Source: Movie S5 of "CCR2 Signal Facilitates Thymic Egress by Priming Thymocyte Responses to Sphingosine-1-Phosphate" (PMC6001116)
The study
The authors ask whether the chemokine receptor CCR2 has a role in the exit of mature T cells from the mouse thymus, comparing wild-type and Ccr2 knockout mice.

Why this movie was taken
It is one condition of a two-dimensional migration assay. Sorted mature CD4 single-positive thymocytes (CD69-negative, Qa-2-positive, "SP4") are mixed on a fibronectin-coated glass-bottom dish: wild-type cells are red, Ccr2 knockout cells green (dyes used: TAMRA and CFSE). The dyes mark genotype only, not signalling. CCL2, the main CCR2 ligand, is premixed evenly in the medium (100 ng/ml); S1P is given from a 0.3 mm capillary at one fixed spot, whose position relative to the field is not stated. Companion movies show no chemokine, CCL2 alone and S1P alone. Single confocal view, one frame every 20 s for 20 min, elapsed time printed top right; no scale bar.

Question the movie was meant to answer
How do wild-type and Ccr2 knockout cells move, in speed and direction, when S1P is supplied locally and CCL2 is present evenly?

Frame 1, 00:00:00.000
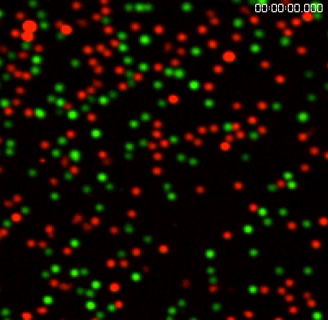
The actors are the most mature CD4 thymocytes, cells close to leaving the thymus. In work on normal thymus, losing CD69 lets such cells keep the S1P receptor S1P1 at their surface, so they can follow S1P into blood at vessels near the corticomedullary junction. CCR2, like S1P1, signals through Gi, which can drive actin polarisation and crawling; fibronectin offers integrins something to grip. Here TAMRA-labelled wild-type cells can sense CCL2 through CCR2, while CFSE-labelled knockouts cannot, and both share one dish. Evenly mixed CCL2 carries no directional information, so it could alter speed or readiness to respond, whereas S1P spreading from the capillary could supply direction. The test is whether CCR2 changes how cells move in that combined setting.

At time zero nearly all cells of both genotypes look compact and round, without a clear leading edge or trailing uropod, although the low resolution would hide fine protrusions. The genotypes are interspersed, singly and in small contact groups, and neither is sorted to one side. Local crowding probably reflects how the cells settled. The brightness differences between cells probably come from dye loading and focal height, not activation. One frame cannot show whether cells are already moving, or where the S1P lies.

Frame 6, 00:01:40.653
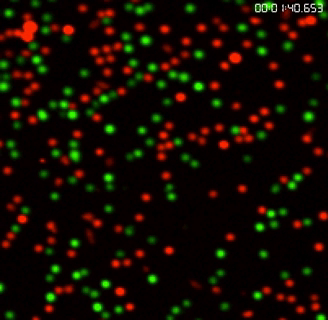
Many thymocytes of both genotypes are now moving, and most of the movers share a direction, toward the right side of the field. Typical shifts are about half to one and a half cell diameters in 100 s. Assuming cells about 6–7 µm wide, that is a few micrometres per minute, plausible for crawling on fibronectin. Other cells of both genotypes stay in place beside the movers, and a few wild-type cells go the other way, so whole-field drift cannot explain the pattern.

Chemotaxis toward S1P through S1P1, which both genotypes should carry, could produce this bias. However, most movers stay round and many neighbours advance together, so gentle flow from the capillary carrying loosely attached cells past firmly attached ones remains possible. A few dim wild-type cells look elongated, perhaps polarised. The knockouts do not visibly lag, so CCR2 is evidently not required for movement here, and its contribution cannot yet be judged.

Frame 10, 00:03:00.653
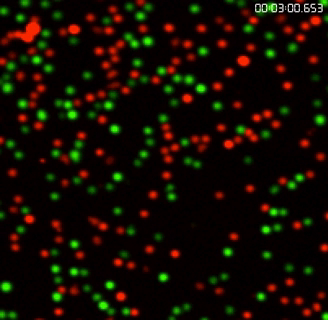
Thymocytes of both genotypes keep up the directional movement, so the bias is sustained rather than a brief settling shift. Over these 80 s many cells advance steadily rightward by about half to one diameter, again a few micrometres per minute under the same size assumption. Speeds differ widely between neighbours. Some wild-type and knockout cells hardly move, probably because they are firmly attached or not responding, and one wild-type cell near the right edge shifts slightly backward.

Individual paths also veer up or down, which suits cells steering on their own, although uneven adhesion in a gentle flow could look similar. One wild-type cell in the crowded upper part goes from round to elongated as it advances, and a dim elongated one lower down becomes rounder. These changes hint at actin-driven crawling, but most movers still look round.

Moving knockouts match the wild-type range by eye, so shared S1P1 signalling could account for the direction. A CCR2 effect on average speed would need tracking.

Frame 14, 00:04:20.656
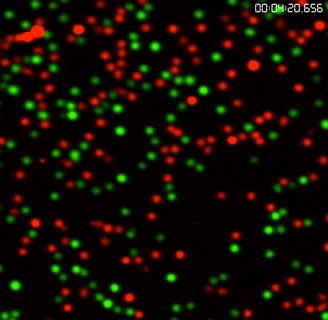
Both genotypes are still advancing rightward, many with a slight downward component, and the rhythm is now informative. Fast cells include a knockout and a large bright wild-type cell close together in the upper right, which cover about 1.8 and 1.4 typical diameters in these 80 s. They move unevenly: the knockout takes its largest step first, when the wild-type cell barely moves; the wild-type cell then starts advancing. Such unsynchronised steps argue against one uniform current carrying everything. They suit cells that make and release integrin contacts independently, though bonds to fibronectin yielding at different times under weak flow could look alike.

Two bright knockouts, one anchored on the right and one in the lower left, each lose most of their CFSE signal within 20 s and stay dim without changing place abruptly. Lysed cells lose CFSE in killing assays (PMC3442097), so rupture is possible; CFSE does not report S1P or CCL2 signalling. The lower-left cell keeps drifting rightward after dimming, so if it ruptured it is being carried.

Several cells of both genotypes stay put, and knockouts remain among the fastest and slowest, so S1P1 may still guide both, with no obvious CCR2 advantage by eye.

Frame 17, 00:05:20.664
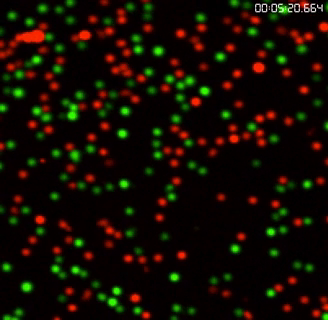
Thymocytes of both genotypes keep migrating rightward and slightly downward, and they now exchange neighbours as each keeps its own pace. Right of centre, a cluster of three wild-type cells breaks up: one advances about a diameter, another about half, while the rearmost barely moves. The touching wild-type pair near the centre draws apart. Contacts therefore look transient, with each cell's grip on fibronectin probably setting its speed.

The fastest obvious mover is a bright knockout in the lower left, which travels steadily for about 1.4 typical diameters in 60 s, roughly 9 µm/min under the same size assumption. Other knockouts stay fixed. CCR2 is thus not needed for fast movement, though a difference in averages remains possible. S1P chemotaxis fits the sustained bias, but this round, bright cell's smooth travel would also suit weak flow.

Two more bright knockouts, one near the top and one right of and below centre, dim to about a third of their CFSE signal within 20 s and stay dim, making four such cells so far, all knockouts. They remain compact and round rather than blurring, which favours dye loss, perhaps through rupture, over a change of focus.

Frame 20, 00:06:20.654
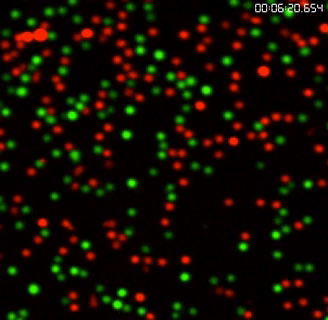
Both genotypes keep their rightward migration, and individual thymocytes are visibly changing gear. The large bright knockout in the lower left, apparently the fastest mover of the last interval, covers about two-thirds of a typical diameter and nearly halts by the end. Another bright knockout at lower centre travels steadily for about one diameter, roughly 6–7 µm/min under the same size assumption. One cell braking while another continues weakens the idea of free drift in a steady current. It probably reflects fluctuating actin drive or integrin grip, although a cell catching on fibronectin under weak flow would also stop.

Stationary cells do not hold back their moving neighbours: near the centre, a wild-type cell moves past the lower edge of a knockout that stays fixed. In the upper right, one wild-type cell draws level beneath another that barely moves.

Moving and stalled cells occur in both genotypes, so the frames still show no obvious CCR2-dependent difference.

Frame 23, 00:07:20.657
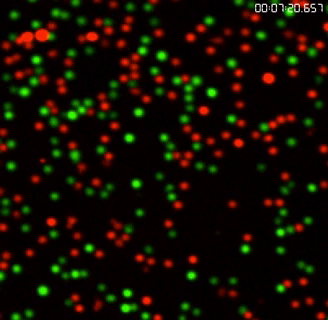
Thymocytes of both genotypes keep migrating rightward, and single cells now show stop-and-go movement. The large bright knockout in the lower left, nearly halted before, restarts slowly and then speeds up, covering about one typical diameter in the minute (6–7 µm/min under the same size assumption). Over the same minute, a bright knockout left of the upper centre does the reverse, taking its largest step first and then nearly stopping. Opposite rhythms fit locally changing integrin grip and actin drive better than a uniform current, although uneven catching under weak flow is not excluded.

Contacts still form and break: below centre, a wild-type cell pulls away from a stationary knockout pair, while a wild-type cell to the right catches up with another and touches it. A dim wild-type cell near the top stretches along its path as it advances, suggesting polarised crawling, though most movers look round.

Fast, slow and fixed cells remain in both genotypes, so a CCR2 effect still needs tracking.

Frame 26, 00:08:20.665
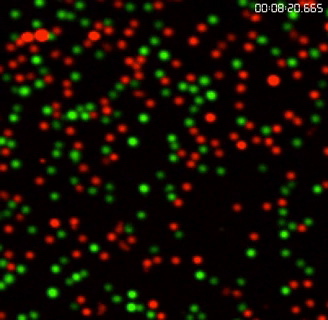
Thymocytes of both genotypes keep migrating mainly rightward and slightly downward, with cell-to-cell differences still reshaping their contacts. Right of centre, a touching knockout and wild-type cell advance together about one diameter (6–7 µm/min under the same size assumption), so here the two genotypes keep pace side by side. Farther right, a row of three wild-type cells breaks: the front two move ahead while the rear one lags. Near the upper centre, several knockouts close in on a bright knockout that barely advances, probably held by stronger integrin grip.

A dim knockout in the upper right edges backward by about a third of a diameter while a wild-type cell just below it goes forward. Steady one-way flow cannot easily explain that, though it may still assist others. A nearby elongated wild-type cell rounds up as it advances, which fits changing polarity, although tilt or focus could contribute. No CCR2-dependent difference stands out by eye.

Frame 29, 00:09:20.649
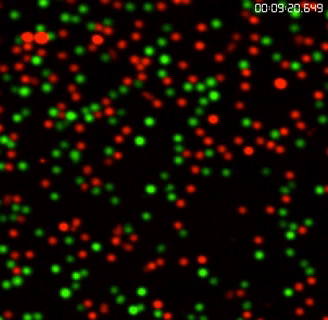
Thymocytes of both genotypes keep migrating mainly rightward, and grip differences between neighbours still decide which contacts last. In the lower left, the large bright knockout, earlier stop-and-go, covers nearly one and a half typical diameters (about 9 µm/min under the same size assumption), its largest step in the middle of the minute. A bright wild-type cell nearby covers about one diameter but slows as it closes on a nearly fixed wild-type neighbour, so contact or stronger grip may be braking it.

Anchored cells persist too: left of centre, a bright knockout stays put while the knockouts beside it move away. Near the centre, a touching wild-type pair splits, one cell going right and the other mostly down. Such divergence suits individual steering better than shared flow, though uneven adhesion could contribute. A dim wild-type cell in the upper right elongates while advancing about a diameter, but its axis lies oblique to its path, so this only weakly supports polarised crawling. A CCR2-dependent difference remains unproven by eye.

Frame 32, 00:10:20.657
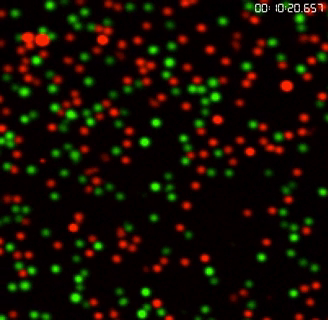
Both genotypes keep migrating mainly rightward, but neighbouring thymocytes take different courses, as cells steering or gripping individually would. Left of centre, a dim wild-type cell moves back and upward by about half a diameter while the wild-type cell beside it goes right and down, and a knockout just above advances past it. Near the centre, a touching wild-type pair pivots, the rear cell moving down as the front one moves up. One-way drift alone does not explain the reversal, though flow could twist a loosely held pair.

In the lower left, the bright wild-type cell advances another diameter or so despite reaching its neighbour, which shifts upward, so contact was at most a weak brake. A dim wild-type cell left of centre stretches roughly along its path while advancing half a diameter, suggesting polarised crawling, although defocus is possible.

The large bright knockout still covers over a diameter per minute while other knockouts and wild-type cells stay anchored, so no CCR2 effect is evident by eye.

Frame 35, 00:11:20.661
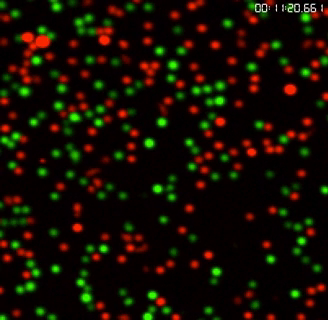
Most thymocytes of both genotypes keep migrating rightward, but the clearest sign of active crawling now comes from a wild-type cell leaving the main direction. In the lower left, the neighbour of the bright wild-type cell, already shifting upward last interval, moves up by about another diameter and trails a narrow extension behind it. This looks like a polarised cell with a uropod, although a dim cell beneath it could mimic the tail. Meanwhile the bright cell advances about half a diameter, mostly early on. Rightward flow alone would not drive that upward movement.

Another wild-type cell, in a small group below centre, stretches while advancing about a diameter, and a dim one near the centre lengthens progressively as it moves right and down. Both suit actin-driven crawling.

Clear elongation has so far appeared in wild-type cells, but too few to credit CCR2. The large bright knockout still covers over a diameter steadily while looking round, so weak flow may still assist some cells.

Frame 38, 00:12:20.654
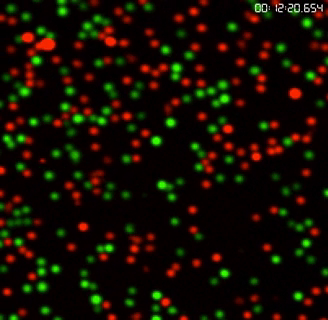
Both genotypes keep migrating mainly rightward and are speeding up: average rightward advance, fixed cells included, is now nearly 0.6 diameter per minute in wild-type and knockout cells alike, against about a third in the first 100 s. A strengthening S1P cue, loosening grip or a growing flow could each do this, and none requires CCR2.

The wild-type cell that left this course in the lower left gives firmer evidence of self-driven crawling. It climbs steadily by about one and a half diameters (roughly 10 µm/min under the same size assumption), and its narrow rear extension travels with it. That makes a stationary cell mimicking the tail unlikely and favours a uropod. Its bright former neighbour goes right by about two-thirds of a diameter, so a shared current cannot explain both paths. The upward cell may be moving randomly or responding weakly to S1P.

Polarity elsewhere is short-lived: the stretched wild-type cell below centre pulls free of its neighbour, advances about a diameter and rounds up, probably as its rear detaches. The large bright knockout still advances over a diameter while looking round, and some cells of both genotypes stay anchored, so no CCR2-dependent difference in speed or direction stands out.

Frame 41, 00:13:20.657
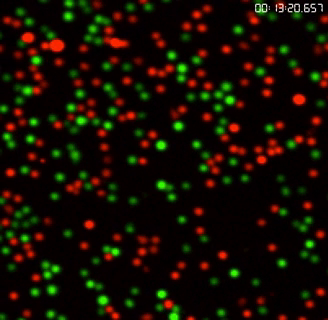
Both genotypes keep migrating mainly rightward, and the fastest cell I have picked out so far is a CCR2 knockout. At the lower edge, a bright knockout covers about two typical diameters in the minute (roughly 13–14 µm/min under the same size assumption): it barely moves in the first 20 s, jumps more than a diameter in the next 20 s, then slows a little. The field edge cuts this cell, so its speed is approximate. CCR2 is therefore not needed for high speed in single cells, though averages could still differ. The cell stays round, so a bond yielding under weak flow could also release it like this.

The self-driven wild-type cell in the lower left climbs over a diameter more, its narrow tail still trailing, and meets a wild-type neighbour. Sustained movement off the main course supports persistent internal polarity.

Three more bright knockouts, in the upper left, upper right and lower right, abruptly dim and stay dim, the two on the right while travelling. Both continue rightward afterwards at much the same pace, so if CFSE loss means rupture, some rightward movement is passive carriage.

Right of centre, a wild-type trio stays anchored. In the upper left, the apparent stretching of a bright wild-type cell comes at least partly from closing on its neighbour, so it is poor evidence of polarisation.

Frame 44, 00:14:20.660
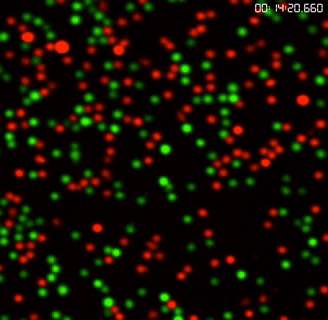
Both genotypes keep migrating mainly rightward, and a knockout trio in the lower left now shows individual steering clearly. The middle cell stays fixed while the upper one moves steadily up and right by most of a diameter and the lower one moves right and down by about half. One shared current would not send attached neighbours apart like this, although contact with the anchored cell could deflect them. Leaving the main course is therefore not special to wild-type cells.

The wild-type cell that had been climbing now, as far as I can follow it among its neighbours, moves mostly right, so its upward run probably ended.

In the upper left, a bright knockout that has been anchored since the start loses about two-thirds of its CFSE signal within 20 s, yet does not move at all. If it ruptured, its remains are still held to the fibronectin, so staying put need not mean a healthy integrin grip. In the same region, the stretched bright wild-type shape resolves into a round cell with separate neighbours, so it was contact, not polarisation.

Bright knockouts at the lower edge no longer cover two diameters; the sprint was brief. No CCR2-dependent difference stands out by eye.

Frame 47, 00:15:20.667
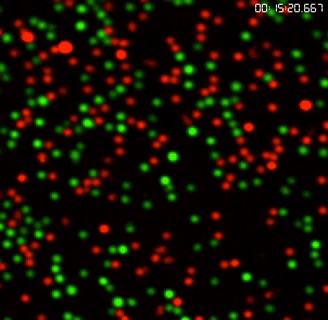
Both genotypes keep migrating mainly rightward, and right of centre they match pace side by side. In a column of three knockouts, the lowest advances over one and a half diameters (about 10 µm/min under the same size assumption), the middle about one and the top just over half, so the column shears. A wild-type cell touching the lowest knockout and a bright wild-type cell beside it each cover just over a diameter. Unequal grip probably sets these speeds. Near the centre, a large bright knockout moves right and down by over a diameter past an anchored knockout trio, so direction and grip still vary between cells.

In a knockout group just above the column, one bright, slow cell dims abruptly within about 20 s and stays dim, as eight knockouts had done earlier. CFSE does not report signalling, so this is not a response to S1P. The cell stays compact, so rupture or another sudden loss of dye is more likely than defocus.

A dim wild-type cell nearby stays elongated roughly along its path, suggesting polarity. No CCR2-dependent difference stands out by eye.

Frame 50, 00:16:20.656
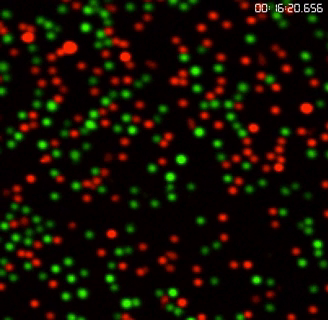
Both genotypes keep migrating mainly rightward, and one anchored knockout in the lower left shows how strongly grip separates neighbours. It stays fixed while the knockouts above and below it, previously touching it, each leave to the right by over a diameter (about 8–9 µm/min under the same size assumption). Toward the lower edge a bright knockout advances about a diameter and touches a slower one. In the lower centre-right, a touching wild-type pair separates because the front cell outpaces the rear. Speeds of this order in both genotypes still show no obvious CCR2 effect by eye.

One observation counts against my earlier reading: the dim elongated wild-type cell near the centre tilts its axis steeply, away from its rightward-downward path, then partly back. Its elongation is therefore weak evidence of steering, and it may be loosely attached.

Below the centre-left, a moving bright knockout dims sharply within about 20 s, the tenth such case. Membrane rupture with CFSE loss could explain it, not S1P signalling.

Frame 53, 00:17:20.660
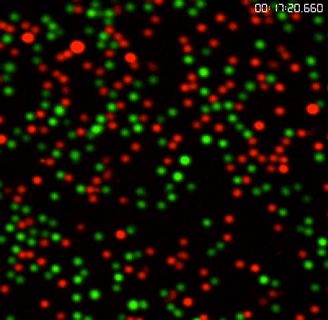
Both genotypes keep migrating mainly rightward, and four bright knockouts lose most of their CFSE signal in this one minute, near the lower edge, at mid-height on the left (two cells) and in the upper left. Each drops within about 20 s and stays compact and dim, and no wild-type cell does the same. All four were moving, and all keep moving rightward afterwards. If they ruptured, that movement is passive and favours some flow; if only dye was lost, they may still be crawling. Brightness cannot decide this, and genotype cannot be separated from dye.

A wild-type cell at mid-height on the left advances about half a diameter past a small fixed speck that labelled cells have crossed before. The speck was already there at the start, so it is debris rather than a tail drawn out from this cell.

Near the centre, a bright knockout advances most of a diameter, slowing at the end, and leaves two anchored knockouts below. Farther right and lower, a wild-type cell moves steadily up by nearly half a diameter, away from a fixed knockout, so off-course movement continues. The dim elongated cell near the centre rounds up, so its shape was transient. No CCR2 effect stands out by eye.

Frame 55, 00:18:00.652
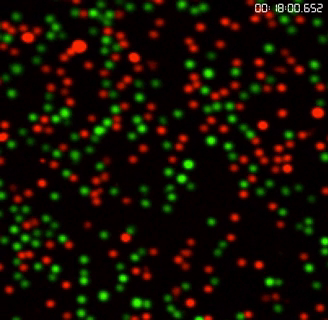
Both genotypes keep migrating mainly rightward, and step timing still differs between cells, as independent grip would produce. Two wild-type cells near the centre, apart from each other, each advance most of a diameter, mainly in the second 20 s. A large bright knockout toward the lower left covers about a diameter, mostly early. Two knockouts right of centre converge until they touch, while others stay anchored. At mid-height on the left, a wild-type cell leaves the fixed speck it had passed over, moving right and down by about half a diameter, with no tail stretched between them.

In the upper right, another slow knockout dims within 20 s and stays in place, about the fifteenth since the movie began. All carry CFSE and no wild-type cell clearly does this, so either the knockouts, the dye or the light exposure of dyed cells could be responsible. None shows signalling. Some of these cells were moving and others fixed when they dimmed, so the change does not depend on whether a cell travels. No CCR2 effect on movement stands out by eye.

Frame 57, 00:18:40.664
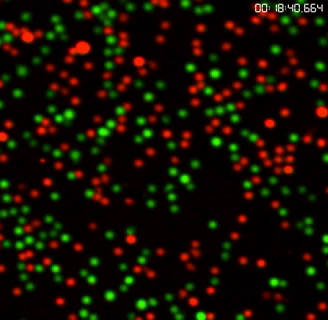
Both genotypes keep migrating mainly rightward, and grip again decides which neighbours stay together. In a column of three knockouts toward the lower left, the middle cell stays fixed while the upper and lower ones move right by about one diameter in 40 s (roughly 9–11 µm/min under the same size assumption), as in the trio I described earlier. In the upper centre, the rear cell of a touching wild-type pair advances about twice as far as the front one, so the pair swings round without separating.

A dim wild-type cell in the upper right shortens towards round, another transient shape.

Near the centre, another bright knockout dims, between the second and third frames, while taking its larger step to the right; about sixteen knockouts have now done so. If it ruptured, it must have been carried, which would favour some flow; if it only lost dye, it may still be crawling. CFSE brightness cannot decide this. No CCR2 effect on speed or direction stands out by eye.

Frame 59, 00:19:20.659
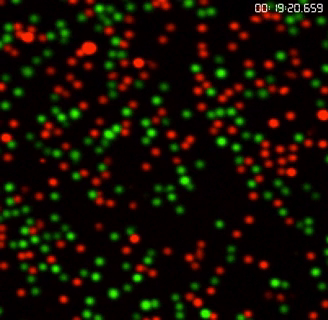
Both genotypes keep migrating mainly rightward, and a moving knockout and wild-type cell still match pace. Near the upper centre, a bright knockout speeds up while covering about a diameter right and down. Just below it, an isolated wild-type cell goes almost as far with a slightly longer first step (both roughly 9 µm/min under the same size assumption). Near the centre, another knockout takes most of its step early and closes on a bright knockout that stays put, probably held by stronger grip. A touching wild-type pair nearby pivots rather than travels as one.

On the right, a wild-type cell moves down by about half a diameter away from a faint wild-type-labelled streak. The streak has lain there since the start and other cells have passed it, so it is a fixed deposit and not this cell's releasing tail; the short downward move is simply another departure from the main course.

I see no new abrupt dimming, and no CCR2 effect stands out by eye.

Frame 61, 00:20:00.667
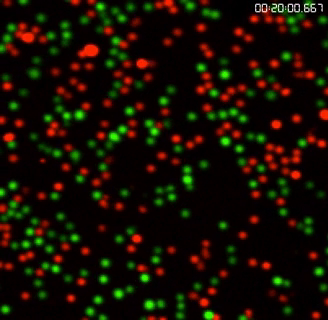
Both genotypes still migrate mainly rightward at 20 min, faster than at the start. Moving cells followed from start to finish went from about 0.5 diameter per minute in the first five minutes to about 0.7 in the last five, in wild-type and knockout alike. Speeds are still set cell by cell: a dim wild-type cell left of centre steadily covers about a diameter, a bright knockout lower down covers slightly less, and a knockout group between them stays anchored. A touching wild-type pair near the centre separates as its front cell outpaces the rear.

On the right, the wild-type cell that moved down goes back up by nearly half a diameter toward the old streak, while an adjacent knockout moves right and down, so reversals persist. A dim elongated wild-type cell in the upper right swings its axis while catching a slower neighbour, so its shape is poor evidence of steering. On the left, a moving knockout halves its brightness in the last frame.

Over the movie, CCR2 was not needed for sustained or fast movement: net displacement averages 0.58 diameter per minute in wild-type cells and 0.55 in knockouts (medians), with nearly every mover going right. S1P guidance and flow remain unseparated.

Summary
SP4 thymocytes can read S1P through S1P1, crawl by Gi-driven actin remodelling and grip fibronectin with integrins. Only wild-type cells also sense CCL2 through CCR2. This scheme is prior knowledge, as the movie shows only cell position, shape and dye brightness.

Cells of both genotypes start mostly compact and round, and by 1:40 many are moving rightward and slightly downward. They keep this up to 20:00 and speed up: moving cells followed throughout go from about 0.5 to 0.7 diameter per minute between the first and last five minutes, in both genotypes. A large bright wild-type cell covers about 14 cell diameters overall and many knockouts 12–18 (roughly 4–6 µm/min net if cells are 6–7 µm wide). Others, including a knockout on the left, stay fixed throughout. Movers stop, restart and exchange neighbours out of step with one another (5:20–9:20), and a wild-type cell climbs off course with a trailing extension (10:20–13:20), so flow alone cannot explain everything.

From about 4:00, bright knockouts one after another lose about half or more of their CFSE signal within 20 s and stay dim.

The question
With local S1P and even CCL2, wild-type and knockout cells move in a sustained, shared direction. Tracking gives median net speeds of 0.58 (wild-type) and 0.55 (knockout) diameter per minute, a difference this field does not resolve (p = 0.4, tracks treated as independent). Practically every mover goes right. Slightly more knockouts stay nearly still (16% against 9%, p = 0.08). CCR2 is therefore not required for directed or fast movement here; a small effect is not excluded.

In the companion movies, each one field, the same tracking gives about 0.1 diameter per minute without chemokine, with little shared direction, and 0.12–0.14 with CCL2 alone, with a weak rightward bias. With S1P alone it gives 0.30 for wild-type and 0.12 for knockout cells, again rightward. Directed movement is thus strong only where S1P was supplied. Movement is faster here than with S1P alone, but knockouts, which lack CCR2, gain too. The extra speed cannot be credited to CCL2 acting through CCR2 from these fields. The genotype gap appears with S1P alone, not here. The unknown S1P position and possible flow leave chemotaxis unproven.

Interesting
1. The drift accelerates by about half in both genotypes. The S1P-alone field holds a steady pace. A building S1P gradient, loosening adhesion or increasing flow could explain it. I am sure of the acceleration, unsure of the cause. Passive beads, an S1P1 antagonist and a relocated capillary would separate these.

2. At least sixteen bright knockouts dim abruptly (4:00–18:40), with no convincing wild-type case, and the same measurement finds none among knockouts in the three companion dish movies. They stay compact, so defocus is unlikely. Rupture is plausible, since CFSE loss is used as a sign of target-cell lysis (PMC3442097), but light damage is possible and genotype is confounded with dye. About ten were moving, and all of these continued rightward afterwards. If they ruptured, part of the drift is passive. My confidence in the dimming is high, in its cause low. Swapped dyes, a membrane-integrity dye and tracking of fixed cells would test it.

3. A wild-type cell moves upward with a trailing extension, then apparently turns right (10:20–14:20). It may be a uropod-bearing cell moving randomly before S1P redirects it. I am fairly confident of active crawling, unsure of S1P steering. Actin and uropod imaging with S1P1 blockade would test it.

